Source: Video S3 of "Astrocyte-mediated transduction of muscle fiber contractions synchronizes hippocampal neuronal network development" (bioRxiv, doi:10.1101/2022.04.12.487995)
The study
The authors grow primary mouse skeletal muscle cells in a dish, collect the medium around them, and apply it to primary mouse hippocampal cultures on microelectrode arrays to ask how muscle-derived factors act on neurons and astrocytes. To test the role of muscle contraction, some muscle cultures receive BTS (N-benzyl-p-toluene sulphonamide), a skeletal muscle myosin II inhibitor.

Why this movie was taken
It is the control without BTS (0 µM), paired with a movie of muscle cultures in 10 µM BTS. Myoblasts from hindlimbs of 4-week-old CD1 mice were grown on Matrigel and differentiated into myotubes. Cells are loaded with the calcium dye Cal-590-AM (shown in grey, brighter when calcium rises), excited at 574 nm. Single panel, one channel, 240 frames. The methods give 12 frames per second, which would make about 20 s if every frame was kept; no clock is printed. Scale bar 100 µm. The frames carry no treatment label; the identification rests on the file's caption.

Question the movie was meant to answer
What does the calcium signal do over time in muscle cultures without the inhibitor, and in which cells?

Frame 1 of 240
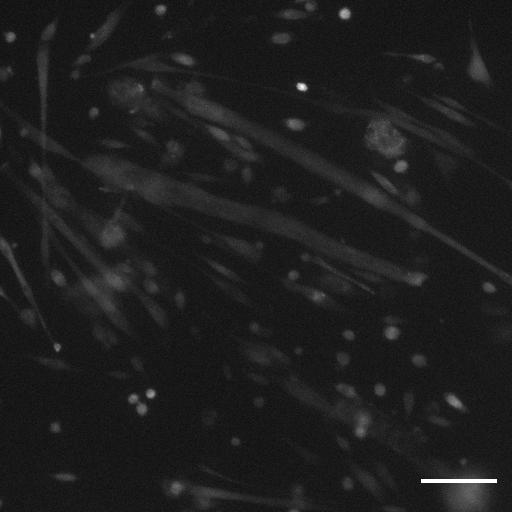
This culture holds muscle at several stages of assembly: multinucleated myotubes made by fusion of myoblasts, with spindle-shaped mononucleated cells (probably unfused myoblasts and some fibroblasts) and rounded cells among them. Two large myotubes run roughly parallel across the field, each around half a millimetre long, and thinner ones lie beside and below them.

In mature myotubes generally, depolarization of the membrane drives voltage sensors to open ryanodine receptors, and the sarcoplasmic reticulum releases calcium throughout the cell within milliseconds. Calcium binds troponin and lets myosin pull on actin, then SERCA pumps it back. Cultured myotubes can do this spontaneously, without nerve. With no BTS, myosin II should be free to turn each calcium rise into shortening, so the movie can test which cells fire, how often, and whether they move.

At this moment the big myotubes appear to be at rest: Cal-590 is dim and fairly even along their length, with no bright segment or wave front. The brightest cells are small, compact or round ones. Cal-590 is not ratiometric, so their brightness may reflect thickness, dye loading or calcium overload in dying cells rather than signalling. One frame cannot separate these; changes over time can.

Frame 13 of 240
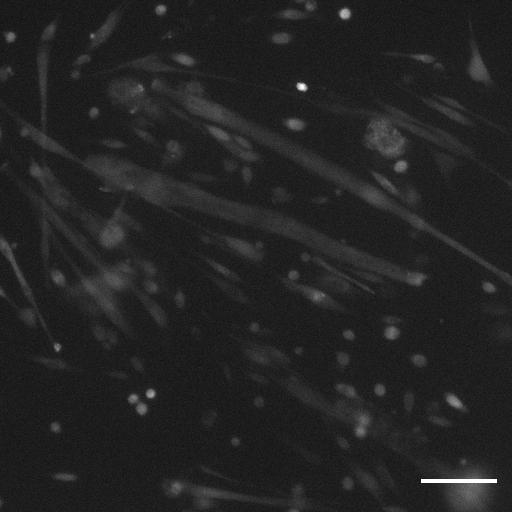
Thin myotubes in this culture are already firing spontaneously, while both large myotubes rest. Over roughly the first second (if all frames were kept), the process meeting the lower large myotube's left end and the spindle-shaped swelling below that tube brighten together three times (frames 2, 7 and 13), by about half or more, and fall back within a few frames. They lie on one line with a second swelling further along and a faint strand between them, so they are probably one thin myotube about half a millimetre long that crosses the large tube.

A second group, a straight thin tube and two slender tubes crossing near its end, flashes on its own schedule (frames 2, 6 and 11). Each tube brightens without widening, and unconnected cells do not brighten with it, which fits calcium release better than movement through focus. The membrane probably fires unaided, opening ryanodine receptors along the tube.

Neither large myotube shows a transient or shortening. Most compact round cells hold steady, which fits thickness, dye loading or sustained high calcium.

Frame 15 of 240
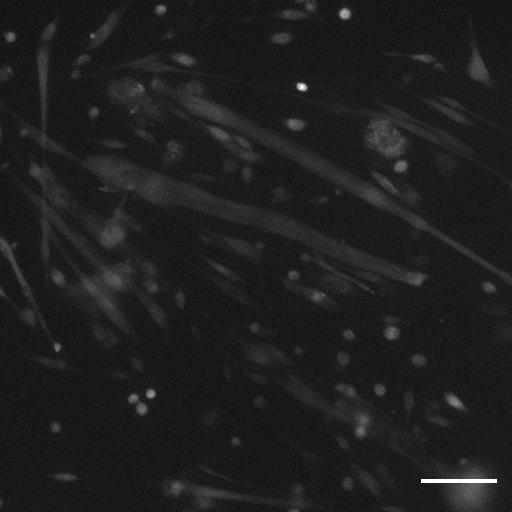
The two groups of thin myotubes now swap: one clears calcium as the other releases it. The long thin myotube crossing the lower large tube falls from its peak back to rest over two frames (about 0.17 s at 12 frames per second), along its left process, its swelling below the tube and its further swelling together. SERCA and cytosolic buffers are the likely cause, although the dye reports only the fall. Meanwhile the straight thin tube and the slender tubes crossing it jump up at frame 14 and are still raised at frame 15.

Opposite changes in neighbouring cells follow from two independent rhythms, and each cell keeps its width as it brightens or fades. No clear shortening accompanies the release at this resolution, so the calcium signal does not show whether myosin is pulling.

Both large myotubes stay dim, without a transient, so activity is confined to their thinner neighbours.

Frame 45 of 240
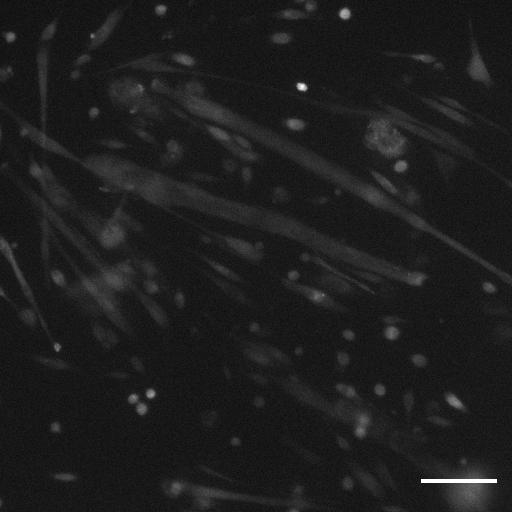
The thin myotubes keep firing rhythmically, each group with its own pacemaker. Over about 2.5 s (if all frames were kept), the straight tube and its crossing slender tubes flash together seven times, almost exactly every four frames (about three per second). The long thin myotube under the lower large tube fires five times at less even intervals (frames 21, 30, 35, 41 and 45). Flashes in the two groups usually fall on different frames, so neither drives the other.

A narrow spindle cell just below the long thin myotube, quiet until now, joins with a burst at frames 31, 36 and 40, rising by about half. A compact cell at the tip of a tube near the field's lower edge also flashes twice, so even a rounded cell can signal.

The crossing tubes' near-simultaneous firing suggests that they are branches of one cell or are electrically coupled. Cultured rat myotubes also fire in near synchrony, and coupling was proposed there (PMC5095645). Both large myotubes remain dim and keep their length.

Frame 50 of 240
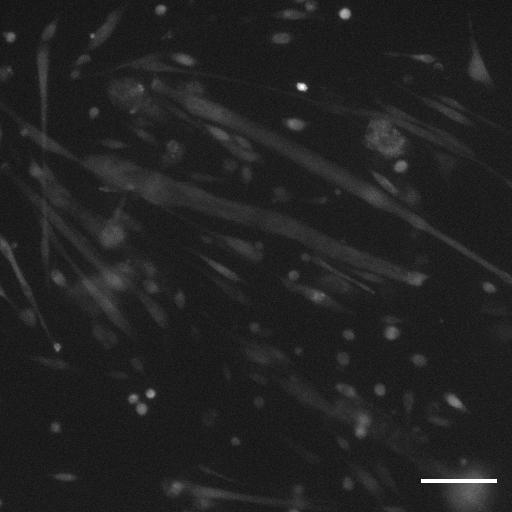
More cells are recruited, and by frame 50 three of the active groups are high at once. Within about 0.4 s (if all frames were kept), the crossing slender tubes fire at frame 46 and again around frames 49–50. The long thin myotube clears its last transient and is raised again at frames 49–50, and the narrow spindle cell below it flashes twice (frames 48 and 50). A thin process beneath the lower large tube's right end also shows its first transient, rising by some 65–70% at frames 48–49 and almost gone by frame 50.

This overlap is probably chance, because the groups run at different intervals and usually fire apart. Each brightening stays inside one cell's outline, while most round cells and the large tubes do not change with it, so a shared displacement of the gel is not needed to explain it.

Both large myotubes stay dim and keep their length. Their sarcoplasmic reticulum shows no detectable cell-wide release, even as thinner myotubes a few tens of micrometres away fire repeatedly.

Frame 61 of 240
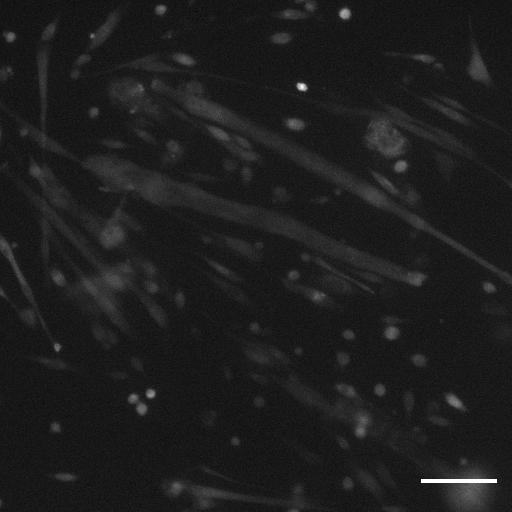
The thin myotubes continue to fire through this interval of about 0.9 s (if all frames were kept), and the fainter look at its end is only the trough between transients. The crossing slender tubes fire at about frames 53, 56 and 59, now closer to every three frames than every four, so their pacemaker has sped up. The long thin myotube fires at frames 54 and 58, and both groups are back at rest together at frame 61. The narrow spindle cell and the thin process under the lower large tube's right end have returned to rest, so their activity comes in short bursts rather than a steady rhythm.

Both large myotubes keep their length and show no transient. About 5 s in, they have not fired, though the thin cells show that this culture can support spontaneous release. The large tubes may simply be between rare discharges, or be less excitable; the quiet alone cannot distinguish these. Most compact round cells hold steady.

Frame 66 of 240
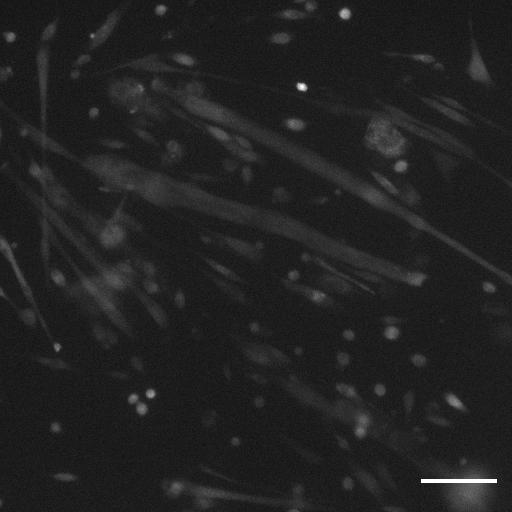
The large myotubes remain at rest while the thin ones keep cycling calcium. In about 0.4 s (if all frames were kept), the crossing slender tubes fire twice (frames 62 and 65) and the long thin myotube once, around frames 63–64, each falling most of the way back within one or two frames. The thin cells therefore have working release and fast removal, presumably ryanodine receptors and SERCA, although the dye reports only the resulting rise and fall.

Cal-590 stays dim and even along both large tubes, and their ends hold position, so there is no sign of cell-wide release or shortening. Every frame of this interval shows the same, so a transient lasting even one frame would have been seen; a small, local release could still go unnoticed.

The difference between the thin and large tubes lies at or upstream of detectable calcium release, perhaps in how often the membrane fires. Blocked contraction could not explain it, because myosin acts after the calcium rise.

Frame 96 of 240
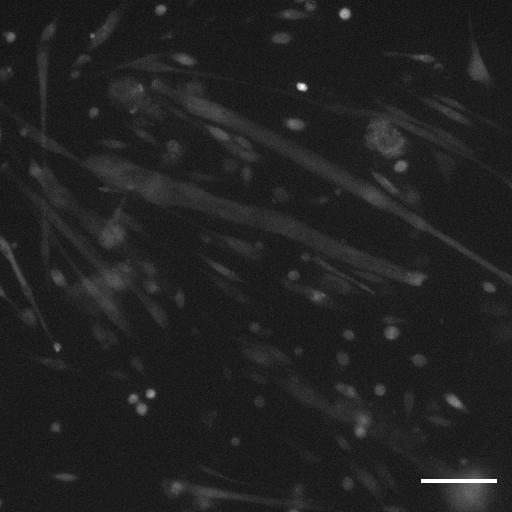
The thin myotubes fire throughout these 2.5 s (if all frames were kept), while both large myotubes rest. The crossing slender tubes produce about nine transients, between three and four per second, and the long thin myotube five, about two per second (frames 70, 76, 81, 86 and 91). The narrow spindle cell begins a second burst, with flashes at frames 74, 79, 87 and 93, after a silence of about two seconds. These repeated rises show that calcium removal keeps pace with release at these rates.

Both groups keep their own intervals, so they are not following a field-wide signal or a rhythm in the bath. Spontaneous action potentials within each myotube are the likely trigger; calcium imaging alone does not show them.

Cal-590 remains dim and even along both large tubes, and their ends and the bulge in the lower tube hold position. No frame shows a cell-wide rise in either, so a short twitch transient lasting a frame or more is unlikely to have been missed.

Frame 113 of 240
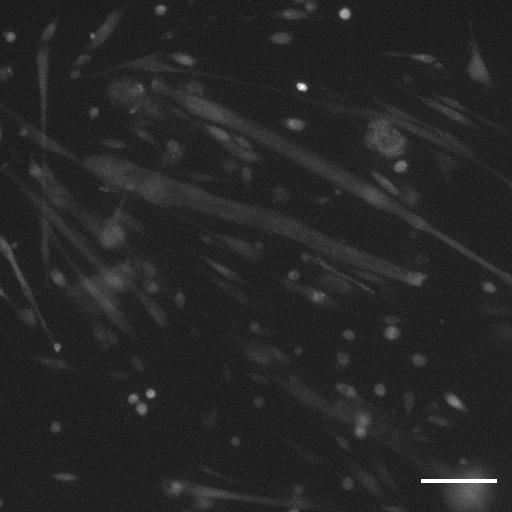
The upper large myotube fires for the first time. At frame 98 its Cal-590 signal jumps by about 65% along its whole visible length, falls to about 16% above rest one frame later and is at baseline within three frames. It fires again at frame 106, equally strongly, about 0.7 s later (if all frames were kept). The whole tube, around half a millimetre, lights up within one frame without a wave front, as expected if an action potential sweeps the membrane and triggers release everywhere nearly together. A slow, self-propagating calcium wave would probably have shown a moving front.

The upper tube's ends move by no more than a micrometre or two, so any shortening is below what can be resolved; firmly anchored ends would allow tension without shortening. The lower large myotube does not respond, so the two are not coupled strongly enough to fire together.

The thin myotubes keep their own rhythms. At frame 113 the whole field lightens, including cell-free gaps, which is a change in illumination or display and not synchronous release.

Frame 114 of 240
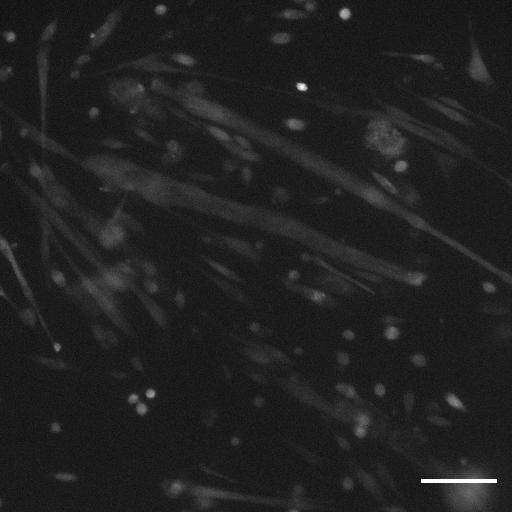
The muscle cells do little in this single step (about 0.08 s if all frames were kept), which falls in a trough between transients of the thin myotubes. The slight lightening at frame 113 is already gone, and the cell-free gaps darkened along with the myotubes. SERCA pumping would lower Cal-590 signal inside a cell that had fired, not in the empty Matrigel around it. The speed of the fall would not settle the matter, because the upper large myotube lost most of its own transients within a frame; the spread into cell-free gaps does. It supports the earlier reading of a change in illumination or display.

Both large myotubes are dim and even, with their ends and the lower tube's bulge in place, so neither is firing. The crossing slender tubes, which last fired at frame 112, stay near rest, and the long thin myotube is only slightly above its trough.

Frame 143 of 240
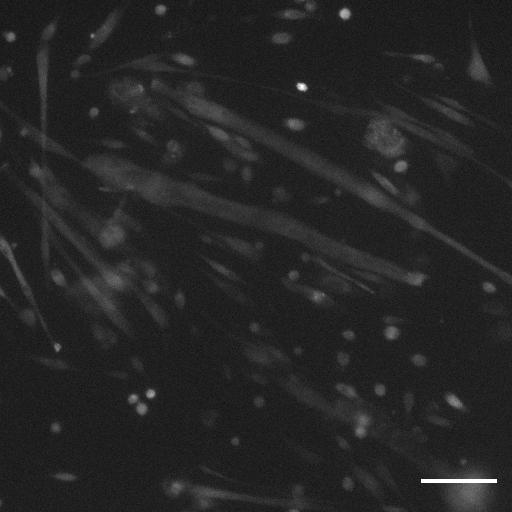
A compact round cell far below the large myotubes switches on at frame 118, after almost ten quiet seconds. Its signal jumps by some three-quarters and then flashes again about every three to eight frames, so at least one compact cell has dynamic calcium and not just heavy dye loading. It could be a mononucleated myoblast or a rounded muscle cell; its shape does not decide this.

The crossing slender tubes reach their fastest rate so far, eleven transients in 2.4 s (if all frames were kept), more than four per second. The long thin myotube fires at frames 115, 120, 125, 130 and 139, so its rhythm drops a beat near the end. The narrow spindle cell and the compact cell at the tip of the lowest tube flash three times each.

Both large myotubes rest throughout; the upper one has not repeated the transients of frames 98 and 106. The field is slightly lighter at frame 143, cell-free gaps included, but the crossing tubes also rise above that background, so their brightening is a real transient.

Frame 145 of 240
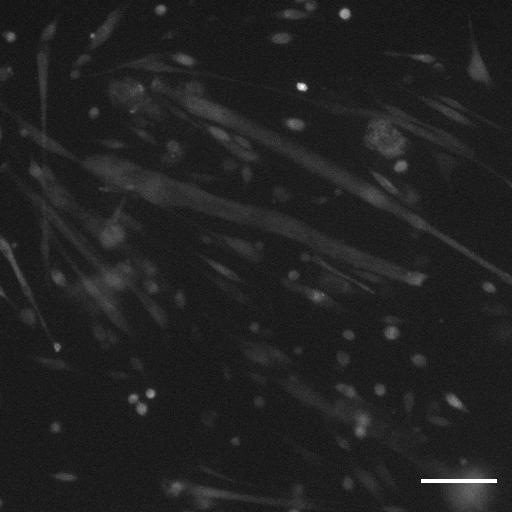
The thin myotubes pass activity through different phases over this short step (about 0.17 s if all frames were kept). The crossing slender tubes, high at frame 143, clear their calcium and are back near rest by frame 145. The long thin myotube fires at frame 144, rising by about half along its left process and both swellings, and has lost most of that rise one frame later. The narrow spindle cell beneath it is beginning to rise at frame 145.

These changes run in different directions in neighbouring cells because each follows its own cycle, and each stays inside one cell's outline. Removal within a frame or two, probably by SERCA and cytosolic buffers, lets them fire again so soon.

Both large myotubes stay dim and even, with their ends in place. The cell-free gaps darken along with the muscle, so the slight overall dimming is not calcium clearance.

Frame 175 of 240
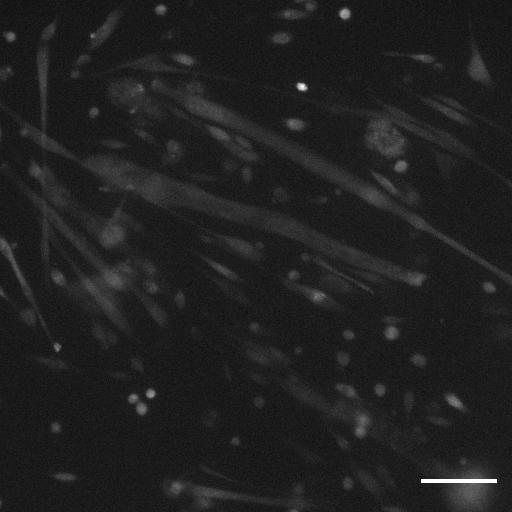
The upper large myotube fires a third time, at frame 151. Its signal rises by about 60%, from the broad body out along the thin tapering end, and is almost gone one frame later; the frame before is already about 10% up. The gap since frame 106 is nearly 4 s (if all frames were kept), far longer than the 0.7 s between its first two transients, so this tube fires sporadically. The lower large myotube again stays dark, and no clear shortening of the upper tube is resolved.

The long thin myotube is speeding up, with eight transients in 2.5 s against five in some earlier spans, and its peaks rise less far above its troughs. Shorter gaps probably leave less time for calcium removal and store refilling. The crossing slender tubes keep flashing about every three frames. The compact round cell that began firing at frame 118 gives another burst between about frames 162 and 167 and then falls quiet.

Spontaneous calcium release without BTS is therefore present in both thin and large myotubes, but differs greatly between cells.

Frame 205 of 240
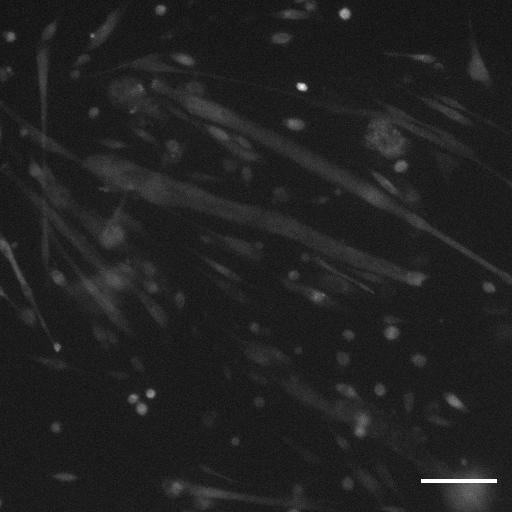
The thin myotubes fire on while both large myotubes rest for these 2.5 s (if all frames were kept). The crossing slender tubes give about nine transients and the long thin myotube seven, so the fainter process, spindle and slender tubes at frame 205 are between transients rather than losing dye or focus. The long myotube's peaks are smaller than early in the movie, in keeping with its shorter rest between them.

The thin process beneath the lower large tube's right end fires at frames 200–201, rising by about half, its first transient since frames 48–49. That gap of over 12 s shows how rarely some cells in this culture fire; a short recording could easily class such a cell as silent. The compact round cell that was active earlier stays at rest.

Neither large tube shows a rise or shortening. The upper tube has three transients behind it, so its quiet is a pause, whereas the lower tube has shown none and could be either inexcitable or firing very rarely.

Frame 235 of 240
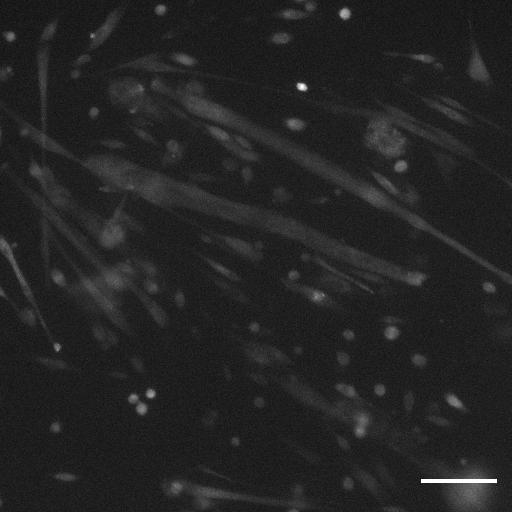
The thin myotubes remain active to this point, with the slowest and fastest now nearly matched. The crossing slender tubes have slowed to about seven transients in 2.5 s (if all frames were kept), while the long thin myotube gives eight. The two groups share some frames here, but they have drifted together from different rates, so this looks like chance overlap more than new coupling. The thin process under the lower large tube's right end fires once more at frame 220, its strongest rise, to nearly twice its resting signal, and the narrow spindle cell resumes at frame 233.

Neither large myotube fires, and their ends and the lower tube's bulge hold position. The upper tube has been quiet for about 7 s since frame 151.

BTS acts on myosin, downstream of calcium release, so it would not be expected to silence these transients directly. This untreated culture supplies half of the test: it shows the calcium side clearly, but any shortening is too small to resolve here, so calcium–contraction coupling stays open.

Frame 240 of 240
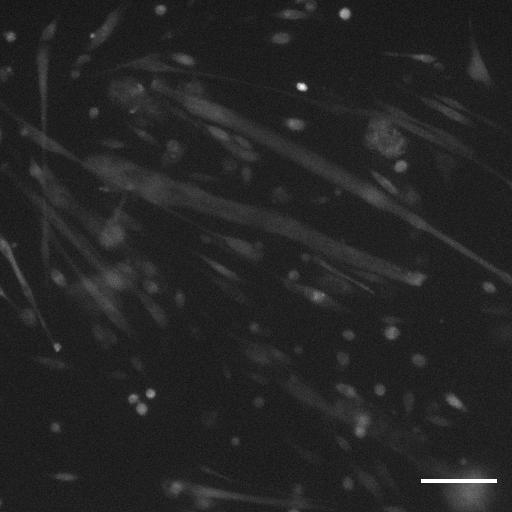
The thin myotubes are still firing as the movie ends, and the large ones are at rest. In the last 0.4 s or so (if all frames were kept), the crossing slender tubes fire at frames 236 and 239, the long thin myotube at 236 and again at 240, and the narrow spindle cell at 239. The sharper look of the swelling below the lower tube and of the tail beyond it in the final frame is the long myotube's newest calcium rise.

Over about 20 s, this culture without BTS shows spontaneous calcium transients in several cells with separate rhythms: more than three per second in the crossing tubes, two to three per second in the long thin myotube, three isolated events in the upper large myotube and none detected in the lower one. Most compact round cells stay steady.

The calcium side of spontaneous muscle activity is therefore clear. Shortening is not: ends and swellings move little or ambiguously, and BTS would act at that later step, so the calcium alone cannot confirm the no-drug label.

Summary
In skeletal muscle generally, depolarization opens ryanodine receptors, the sarcoplasmic reticulum releases calcium, and myosin II pulls on actin until SERCA pumps the calcium back. Cultured myotubes can do this without nerve; rat myotubes in culture fire spontaneous action potentials as they contract (PMC5095645). Here, without BTS, several myotubes fire spontaneously over about 20 s (if all frames were kept), each with its own rhythm.

A straight thin tube and two slender tubes crossing it flash together about 73 times, between three and four per second. A long thin myotube, running from the process at the lower large tube's left end to two swellings below that tube, fires about 50 times, speeding from about two to three per second while its peaks shrink. The upper large myotube fires three times (frames 98, 106 and 151), rising about 60–65% along its visible length and losing most of it within a frame. The lower large myotube shows no transient. A spindle cell, a thin process and two compact cells fire in bursts or singly. Most round cells stay steady. A field-wide lightening at frame 113 included cell-free gaps and was not firing.

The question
Calcium rises briefly and repeatedly in thin myotubes throughout the movie, rarely in one of the two large myotubes and not detectably in the other; a few small cells also fire (for example, one round cell from frame 118). Each transient fills a cell or a group of connected tubes, lasts one to a few frames, and leaves cell width and most unconnected neighbours unchanged, so it is not a focus shift. The calcium answer is therefore clear for this field. Contraction is not answered: large-tube ends move by no more than a micrometre or two, and changes of shape in the thin cells cannot be separated from their brightening. In the paired BTS movie, most of the clear flashing is in compact round cells, with one thin cell at the field's edge. One field each cannot show that BTS caused the difference, and BTS is expected to act downstream of calcium release.

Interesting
1. Neighbouring myotubes fire independently, yet the crossing slender tubes are almost synchronous. They may be branches of one cell or be electrically coupled, as proposed for rat myotubes in culture (PMC5095645). The synchrony is certain at this frame rate; its cause is not. Dye filling of one tube, a gap junction blocker and faster imaging would separate these.

2. The two large myotubes differ: the upper fires three times as a whole, the lower not at all. The upper probably fires by action potential, since no slow wave front appears. The lower may lack excitability or release coupling, or fire rarely. Field stimulation tests excitability and coupling, caffeine tests ryanodine receptors and stores, and tetrodotoxin tests dependence on sodium channels.

3. The long thin myotube speeds up as its transients shrink. Shorter gaps probably leave calcium removal or store refilling incomplete, though a rising resting signal or slow drift in focus could contribute. Confidence is moderate. Pacing one tube at set rates with a ratiometric calcium dye would test it.

